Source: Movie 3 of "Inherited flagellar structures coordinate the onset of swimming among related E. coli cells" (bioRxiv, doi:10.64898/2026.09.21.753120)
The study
The authors grow E. coli (K-12 MG1655) in a microfluidic "mother machine", follow flagellar promoter reporters in single cells over many generations, and use exit from the growth channel as the readout for the onset of swimming.

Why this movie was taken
It follows an early (Class II) flagellar promoter during a medium change. Yellow is PclassII-mVenus, a fliA promoter reporter; red is PrpsL-mKate2, a constitutive marker in all cells. The two are overlaid in one panel showing a row of narrow, dead-end trenches (about 25 x 1.4 µm) along a flow channel. The caption mentions no traps and no mutation, so this is presumably wild type in the standard device. Which end of the trenches is open is not stated. Rich medium is replaced by conditioned medium (filtered from a growing batch culture) at t = 0. Imaged at 37°C; the printed clock runs from -120 to 1107 min, about 3 min per frame. Scale bar 10 µm.

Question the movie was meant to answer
How does the Class II reporter signal behave in individual cells and their relatives over time, before and after the medium switch, and do cells stay in their trenches?

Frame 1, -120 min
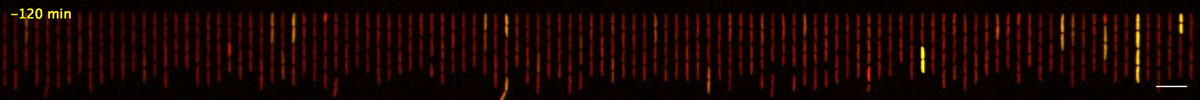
Each trench holds a single file of E. coli growing and dividing. The cell at the dead end, the "mother", normally stays put while its descendants are pushed toward the flow channel, so neighbours are close relatives. The files line up evenly at one end and are ragged at the other, where a few cells bend outward, so the ragged end is probably the open one.

Flagella are costly and, from other work, are built through a cascade. FlhDC switches on Class II genes for the hook and basal body and for FliA, the sigma factor that, once freed from FlgM, drives Class III genes for flagellin and chemotaxis. PclassII-mVenus therefore reports commitment to the early steps, not swimming itself. If mVenus is stable, it also outlasts promoter activity and fades mainly by dilution through growth.

Two hours before the switch, in rich medium, the trenches are packed and the population is mostly Class II-low: nearly all cells show mKate2 with little mVenus. A few are strongly on, including two adjacent cells at the probable closed end of one trench, likely sisters, whose trench-mates remain low. One nearby file is bright along most of its length, as if a lineage shares the state. Conditioned medium will test whether this rare expression spreads and whether cells then leave.

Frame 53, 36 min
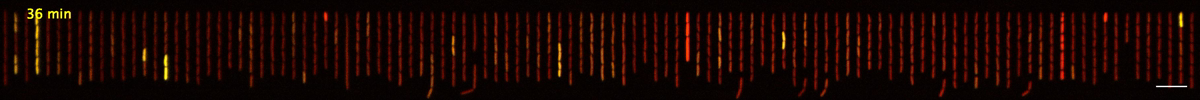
Class II expression is already pulsing in rich medium, lineage by lineage, as cells switch the promoter on, off and sometimes on again. The file that was bright along its length dims together within about 50 min, its cells still growing. That fits promoter shut-off followed by dilution of mVenus, since cells here double about every 24 min.

In the next-to-last trench on that side, the bright dead-end pair fades by about −80 min. A cell just outside it, probably a descendant, then fires strongly, becomes two equally bright cells and is gone by −30 min. By 36 min the dead-end cell there is bright again, so one mother has probably pulsed twice. In another trench, brightness near the dead end spreads through nearly the whole file, probably inherited through division. This one-way traffic confirms that the ragged end is open.

At 36 min in conditioned medium there is no population-wide rise: about one trench in twenty holds a clearly bright cell, as before the switch. Trenches remain mostly full. Growth pushes most cells out, but one Class II-low file slides off its dead end and loses all but its innermost part at 9–15 min, so cells can slip out without visible flagellar expression. A short stack of mKate2-rich cells, with divisions still visible between them, has nearly stopped growing, perhaps stressed.

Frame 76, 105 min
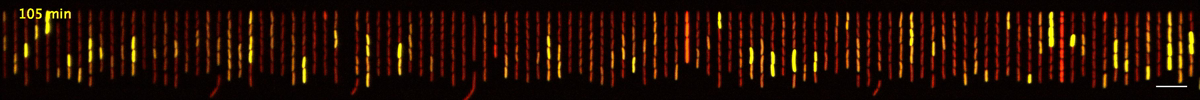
The population is now answering the medium change: from about 50–60 min many more lineages fire the Class II promoter. By 105 min about half of the trenches hold a clearly mVenus-bright cell, against one in twenty before. Firing remains pulsatile and unsynchronised. At the far side from the clock, a cell near the dead end goes from faint to intense in about 12 min, then divides into two equally bright daughters, while a nearby file stays low. Doubling has slowed only from about 24 to 30 min, and the constitutive mKate2 rises by roughly 40% while the brightest tenth of cells more than triples its mVenus. Slower dilution alone therefore cannot explain the rise; synthesis must have increased. Another lineage there fades, then brightens again, supporting repeated pulses. Conditioned medium probably raises FlhDC activity, making pulses more frequent, perhaps through nutrient depletion.

Most trenches stay full, so Class II commitment has not yet brought widespread exit. One Class II-low file vanished whole between 36 and 39 min, probably slipping out passively. The mKate2-rich stack has hardly lengthened, yet its mVenus roughly doubles, as expected if a stable protein accumulates when growth no longer dilutes it.

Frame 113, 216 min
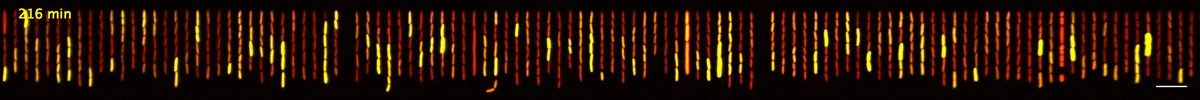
Abrupt losses of Class II-high cells have begun, although expression remains a train of separate pulses rather than a lasting on-state. In four trenches past mid-row, intense cells and their outer relatives disappear within single 3-min steps at about 135, 159, 168 and 177 min, each time emptying half to two-thirds of the file and leaving survivors at the dead end. A fifth, almost uniformly Class II-high file lifts off its dead end at 183 min and is gone, mother included, at 186 min. Growth cannot clear a file in 3 min, so swimming is likely; Class II-low files slipped out earlier, so passive loss remains possible.

Other pulses run their course. In a file near the scale bar, a modestly lit cell at 180 min becomes two intense sisters by 198 min and is brighter still at 216 min. Two trenches away, a sister pair bright at 162–180 min becomes a dimmer, more numerous cluster by 198 min, mostly pushed out by 216 min. So the promoter probably shuts off, and growth both dilutes and exports the mVenus, leaving low cells behind.

Most trenches stay full. The slow mKate2-rich stack resumes slight growth, lengthening by about a fifth, and gains mVenus.

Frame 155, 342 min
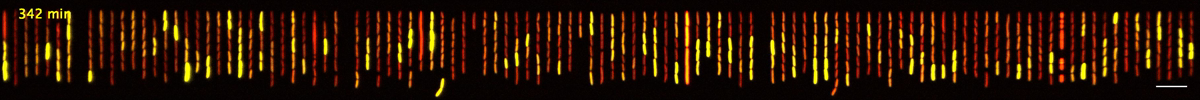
The Class II-high state is again followed by losses of whole or nearly whole files, although most lineages still pulse and stay. Near the clock, cells in one file switch on around 237 min, become intense by 258–279 min and pass mVenus to most of the file. At 303 min the whole file shifts outward off its dead end, is back at 306 min, shifts out again at 309 min and is gone at 312 min, mother included; the trench stays empty. Growth pushes only outward, so this reversal points to active movement, though the reporter cannot show flagella. Farther along the row, another mostly Class II-high file loosens, with gaps opening between its cells, and leaves by 297 min except for one short cell at the dead end.

Passive loss still occurs: a long Class II-low filament, different from the slow stack followed earlier, slides out between 240 and 270 min, leaving a short cell that scarcely grows.

Two trenches from the emptied one, a lineage completes a pulse: one cell brightens by 237 min, yields bright descendants, then the file fades by 321–342 min. Class II firing therefore does not guarantee exit, perhaps because Class III activation needs a longer or stronger pulse.

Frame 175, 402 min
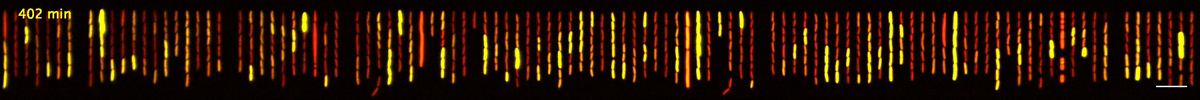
Strong Class II pulses again precede sudden loss of whole files, while others run their course and fade. In one trench between the clock and mid-row, mVenus-bright cells near the dead end grow and pass the signal down most of the file by 372 min; the file shifts outward at 375 min and at 378 min every cell is gone, mother and low outer cell included. Two trenches away, another pulse lights the inner cells at 348–372 min, then fades in their descendants, which stay. This supports the idea that pulse strength or duration matters, probably through Class III activation and working flagella, though neither is reported here.

Near the scale bar, another file with an intense cell at its dead end also empties between 375 and 378 min. A third bright file mostly empties at 354 min, leaving a short, lit cell that dims. Brightness alone does not ensure exit: a stack of long, slow-growing cells rich in mVenus and mKate2 stays put, perhaps wedged or non-motile. Meanwhile, a lineage near the clock starts a fresh pulse by 372 min and intensifies, so firing remains unsynchronised.

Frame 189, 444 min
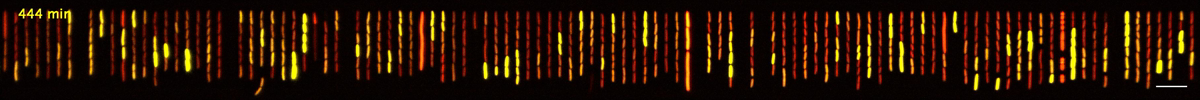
Strongly Class II-high lineages are again leaving, and one exit can now be seen in stages. Just past mid-row, an intensely mVenus-rich file loses its outer cells between 402 and 405 min. The two cells at the dead end follow by 411 min. In the fourth trench beyond it, a bright dead-end cell and its daughters shift outward at 432 min and are gone at 435 min, together with their low outer relatives, perhaps shoved out by swimmers behind them. Two other intense files mostly empty between 438 and 444 min, each leaving a short bright remnant, so partial emptying may be an early step of exit. Motility remains inferred.

Between the two emptied trenches, a short file gives clean evidence for dilution: its cells fade while the file nearly doubles in length, with no export visible. Next to it, a cell in a low file switches on by 417 min, intensifies, and is two bright daughters by 444 min. The slow-growing stack of bright cells still stays put.

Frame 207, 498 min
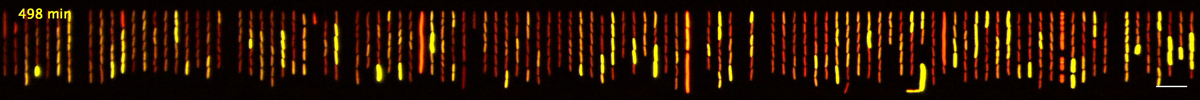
Class II-high cells are leaving by two routes, and two files move back and forth inside their trenches, which growth cannot do. Past mid-row, a file with an intense inner pair slides off its dead end at 447–450 min; one bright cell floats mid-trench at 453 min, and at 456 min a bright cell lies at the dead end again. Just past mid-row, another file loses its low outer cells by 465 min. Its bright inner cells then sit about 8 µm outward at 468 min and are back at the dead end at 471 min; the outermost, intense one leaves by 480 min. Such reversals point to swimming, though motility is not reported here.

Elsewhere growth exports single cells. In two neighbouring trenches near the clock, intense cells descend to the mouth and leave one by one by 471–480 min, while Class II-low relatives stay behind. Three trenches away, a bright lineage grows and divides for nearly an hour with little fading, so its promoter probably kept working against dilution, yet its inner cells have not left.

Farther along the row, a long, intense cell rides to mid-trench, then jumps to the mouth between 489 and 492 min as the low cells ahead of it vanish. It lies there folded into the channel, still in place at 498 min, so this exit shows no sustained swimming. Near the scale bar, fresh pulses brighten from about 480 min.

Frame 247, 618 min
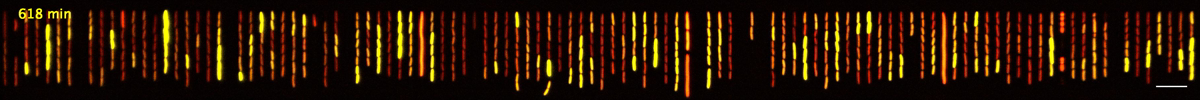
Class II-high files can be seen losing most of their cells and then restarting from a survivor. In the isolated trench just past mid-row, an intense file stays intact until 567 min. At 570 min only a short bright cell remains at the dead end; it then elongates and dims to 618 min. Near the scale bar, a file with bright inner and low outer cells empties between 552 and 558 min, leaving one bright dead-end cell that also regrows and fades. Swimming is the likely cause, with low relatives probably shoved out, but motility is unreported. The fading suggests promoter shut-off and dilution, so the survivors resemble cells that ended their pulse without leaving.

The last trench on that side exports one bright lineage by 558 min, relights by 579 min and is intense by 597 min, another repeated pulse. Class II-low cells bend at several mouths, supporting flow as the cause. The slow-growing stack loses only about a fifth of its mVenus in two hours, whereas growing cells halve theirs by dilution about every 33 min, so mVenus is lost mainly through growth. Not every disappearance is an exit: in a file of growth-arrested cells, one dims in place within about 10 min while the cells outside it stay, so it probably lysed.

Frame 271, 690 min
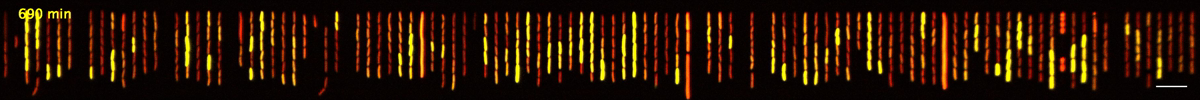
A strong Class II pulse again ends in loss of a whole file, this time with the exit caught partway. In a trench between the clock and mid-row, every visible cell is intensely mVenus-rich at 618 min. By 630 min the middle is vacated, with one bright cell bending out of the mouth and bright cells still at the dead end. All are gone by 642 min, and the trench stays empty. Growth cannot open that gap or expel a mother, so swimming is likely, though unreported.

Three neighbouring lineages show the slower route: intense cells move to the mouths and leave by 642–666 min, while dimmer inner relatives stay. In one of these trenches an inner cell relights by 654 min and yields several intense cells by 690 min, so exporting one bright branch does not stop its relatives from firing.

The survivor in the isolated trench past mid-row has refilled its file. One outer descendant lights at 654–666 min and is gone by 678 min, leaving low cells, so emptied lineages can both regrow and pulse anew.

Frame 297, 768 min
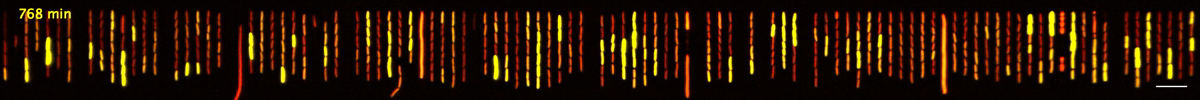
Class II pulses are ending in a cluster of neighbouring lineages, mostly without emptying their trenches. In five adjacent files near the scale bar, several intense cells lie well inside at 702 min. They then move to the mouths behind low outer relatives and leave by about 756 min, while inner cells fade in graded steps over roughly 40 min. By 768 min all five files are still occupied and mostly low. This fits promoter shut-off, with growth both diluting and exporting stable mVenus; the files ending together may be coincidence.

Other files leave whole. Just short of mid-row, a file bright along its length loosens, with gaps opening between its cells at 714–717 min, and is gone, mother included, by 720 min. Past mid-row, another bright file drifts outward from 693 min, cell after cell, and is gone by 705 min. Swimming probably explains these losses, but remains unreported. The latter's neighbour stays full while its dead-end cell fires from about 717 min. A trench near the clock loses most of its intense file at about 702 min, and inner survivors refill it by about 756 min.

In the slow-growing stack, the middle cell dims in place between 693 and 702 min while the cells on either side stay, so it probably lysed rather than left. A long Class II-low filament lengthens and slides partly into the channel, so flagellar commitment is not needed for a dead-end cell to leave its position.

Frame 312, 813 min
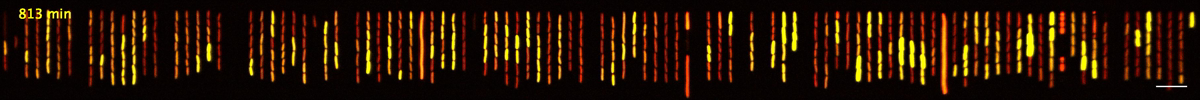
Class II pulses now end in both fast and slow losses, and the last trench near the scale bar shows one turning into the other. There an intense cell divides by 783 min and its daughters ride growth to the mouth by 798 min. By 804 min they are gone, along with the low relatives between them and the dead end, where one bright cell remains. Growth alone cannot clear the middle of a file in 6 min, so swimming or a passive slip is likely. Two trenches inward, intense cells are exported by 792 min while low inner cells stay.

Just short of mid-row's long mouth-blocking cell, two neighbouring bright files mostly empty between 774 and 783 min, each leaving inner cells, one low and one bright.

Beside the long continuous cell, three adjacent files brighten together over about 30 min while still growing. They are separate lineages, so this is coincidence or perhaps a shared local cue.

The Class II-low filament near the clock leaves by 783 min, completing its probably passive exit.

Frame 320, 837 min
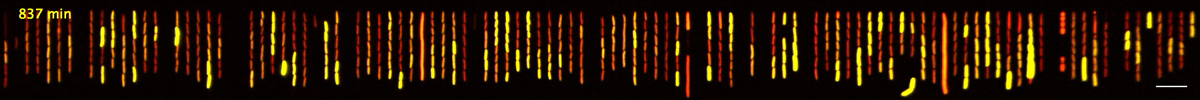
Two whole files rich in Class II mVenus leave in this interval, one after moving back and forth. Near the scale bar, an intense file shifts outward off its dead end by 822–825 min; at 828 min one bright cell is back at the dead end, at 831–834 min a bright remnant sits mid-trench, and at 837 min the trench is empty. Growth pushes only outward, so swimming is likely. A few trenches farther, another bright file is reduced by 837 min to one intense dead-end cell.

The three files beside the long continuous cell that brightened together end their pulses differently, so similar, neighbouring pulses do not fix how cells leave. In one, an intense pair and the bright cell outside it vanish between 816 and 819 min. In the next, a low outer cell leaves first, the intense pair keeps lengthening until 825 min, then jumps out by 828 min while low inner relatives stay. Yet one bright cell lies at the mouth until 837 min, barely moving, so this exit shows no sustained swimming. In the third file, an intense cell divides and its daughters leave one at a time by 834 min, the slow route.

Near the clock, inner cells in two files go from low to intense within about 15 min, one while an older bright branch still sits near the mouth. Their neighbours do not follow, so firing remains unsynchronised.

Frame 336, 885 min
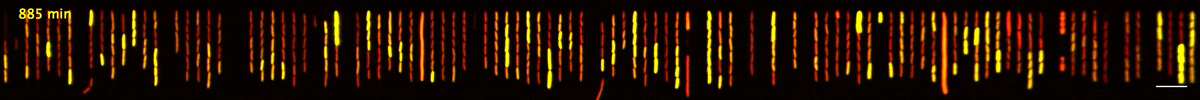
Sisters are now firing the Class II promoter unequally, so shared ancestry biases a pulse without setting its strength. In the second-to-last trench near the scale bar, an adjacent pair, similarly lit at 837 min, diverges by 846–852 min. One becomes intense and leaves by 870 min, while the other stays moderate. Further inside, low relatives then brighten from 861 min and are extremely mVenus-rich by 885 min. That is too fast for slowed dilution alone, so synthesis must have surged. Next door, a moderate pair simply rides growth out, leaving low cells.

Three losses look more active. Near those trenches, a lone intense dead-end cell vanishes by 846 min, with no relatives to push it. Past mid-row, a mostly bright file disappears whole between 852 and 861 min. Nearer the long continuous cell, a bright file is reduced by 870 min to two separated short cells, then to one by 876 min. Growth cannot open such gaps, so swimming is likely, though a passive slip remains possible.

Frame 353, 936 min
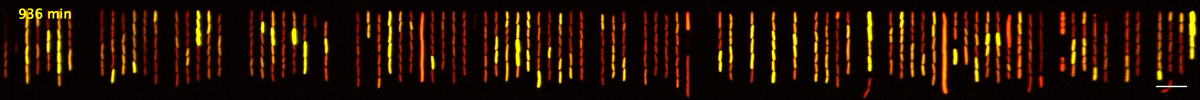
Class II-high cells again reverse direction inside a trench, here in the clearest single-cell case so far. A few trenches from the long continuous cell, an intense dead-end cell loses its outer relatives between 903 and 906 min and floats off the dead end. It lies nearer the dead end at 909 min, in mid-trench at 912–915 min, back at the dead end at 918–921 min, and is gone at 924 min. Growth pushes only outward, so these reversals suggest swimming, though a loose cell could also be jostled, and motility is not reported here.

Whole files still leave abruptly. An intense file just beyond the mouth-blocking cell and another a few trenches before it vanish almost together at 900–906 min; the first lifts off its dead end just before. Near the clock, an intense dead-end cell slides outward at 921 min behind its low outer relatives, bends into the channel at 924 min and is gone at 927 min, after at least 30 min of strong signal.

Near the scale bar, the extremely mVenus-rich lineage departs stepwise by 912 min while low inner cells stay. Its neighbour then intensifies and loses its outer pair between 933 and 936 min, as inner relatives brighten. Between the clock and mid-row, other lineages switch on from about 927 min, so pulses continue unsynchronised.

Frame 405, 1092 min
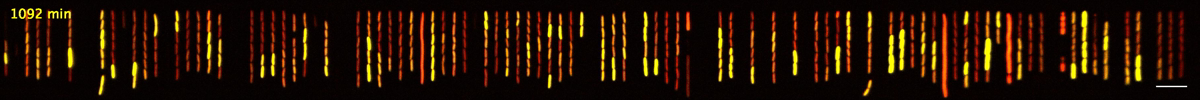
Survivors of near-complete file loss can fire the Class II promoter again, so a pulse does not lock a lineage into leaving or staying. In the isolated trench nearest the long continuous cell, a bright file is reduced by 963 min to a short bright dead-end cell. Its lineage refills the trench by about 1041 min as mVenus fades, consistent with promoter shut-off and dilution, and by 1092 min the dead-end cell is bright again.

Loss continues elsewhere. At the scale-bar end, the last, intense file is gone by 963 min and its trench stays empty. Near the clock, another file shrinks to an intense dead-end cell by 1041 min, gone by 1065 min. Growth would not normally expel mothers, so swimming is likely, though unreported.

Beside the emptied end trench, two lineages fire by 987 min and are low by 1092 min with their inner cells retained. The third stays low from 987 min, despite the same medium, so firing remains a lineage-level event.

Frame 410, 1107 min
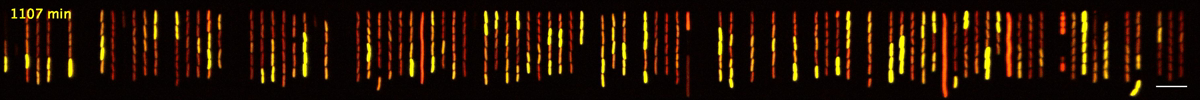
Class II-high cells are being exported by growth in this last quarter hour, and no whole file vanishes. In two trenches near the clock, an intense cell sits at the mouth with low relatives behind it. One is gone by 1098 min. The other advances a little every 3 min as the file lengthens behind it and is gone by 1104 min, leaving a continuous low file. An intense cell near the scale bar leaves similarly by 1101 min, exposing a low one. Both bright and low cells bend on reaching the channel, again pointing to flow.

New pulses continue: in a trench beside the clock and another before mid-row, cells brighten over about 10–15 min while their neighbours stay low.

So after 18 h of conditioned medium, Class II expression remains pulsatile and unsynchronised, and most trenches stay occupied. Early flagellar commitment therefore does not guarantee exit; which pulses reached Class III and swimming remains unreported here.

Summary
Each trench holds a family of E. coli: a mother at the dead end grows, divides and pushes descendants toward the channel. From other work, FlhDC switches on Class II genes for the hook, basal body and FliA; once the basal body exports FlgM, FliA drives Class III genes [PMC7549644]. PclassII-mVenus therefore reports early commitment, not swimming itself.

In rich medium (-120 to 0 min) about 5% of trenches held a clearly bright cell, in sparse pulses. In conditioned medium this passed 20% at 60 min, reached half by 105 min and stayed near three-quarters from about 300 min, still unsynchronised at 1107 min. Doubling slowed only from about 24 to 30–35 min, so synthesis rose. Cells brightened within 10–30 min, passed mVenus to daughters, then usually faded by dilution. Two trenches never fired.

Most bright cells rode growth out. But from about 135 min, large parts of bright files vanished within minutes, and from 186 min whole files. Several moved back and forth first, strong evidence for swimming. Some survivors refilled their trenches and fired again.

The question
Largely answered. Class II expression is pulsatile, shared among close relatives, rare before the switch and frequent after it. Most cells' families stay: 2 of 112 trenches were empty at 200 min, about 12 at 837 min and 22 at 1107 min. Of those 22, one low file and one low filament slipped out; the other 20 had an intensely Class II-high dead-end cell shortly before, a state found in only about an eighth of comparable windows. The converse fails: of roughly 150–215 strong pulses in dead-end cells, about one in ten ended in loss of the whole file and a similar share in a large partial loss. The two silent lineages kept their mothers throughout. Class II firing thus seems needed for active exit but does not ensure it. Reversals at 303–312, 447–471, 822–837 and 903–924 min support swimming. In another mother-machine study, about 35% of wild-type lineages left over 20 h while paralysed motA cells stayed [PMC13716390]. This movie has no Class III reporter, motility mutant or unswitched control, so the medium's causal role remains inferred.

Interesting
1. Many intense pulses end without exit. In the companion Class III movie, bright signal appears in only about 1–4% of trenches at a time, against more than half here, so a later step, perhaps FlgM export, may filter Class II pulses. Sure that few pulses lead to exit, less of the comparison, since display scales may differ and the brightest signals are clipped. Test: image both reporters in one cell, with and without FlgM.

2. Low relatives often vanished with bright ones (375–378, 921–927 min). Swimmers may shove non-expressing kin out, so exit would overestimate individual motility. The joint loss is clear; the shoving is a guess. Test: label flagellin in single cells and compare with paralysed motA mutants.

3. Survivors regrew, faded and sometimes fired again (963–1092 min), and similarly lit neighbours, probably sisters, diverged (837–852 min). Lineages may thus hedge between staying and leaving with only short memory. Sure of the events, less of their benefit. Test: measure sister correlations and pulse intervals across many lineages, with FlhDC set at fixed levels.

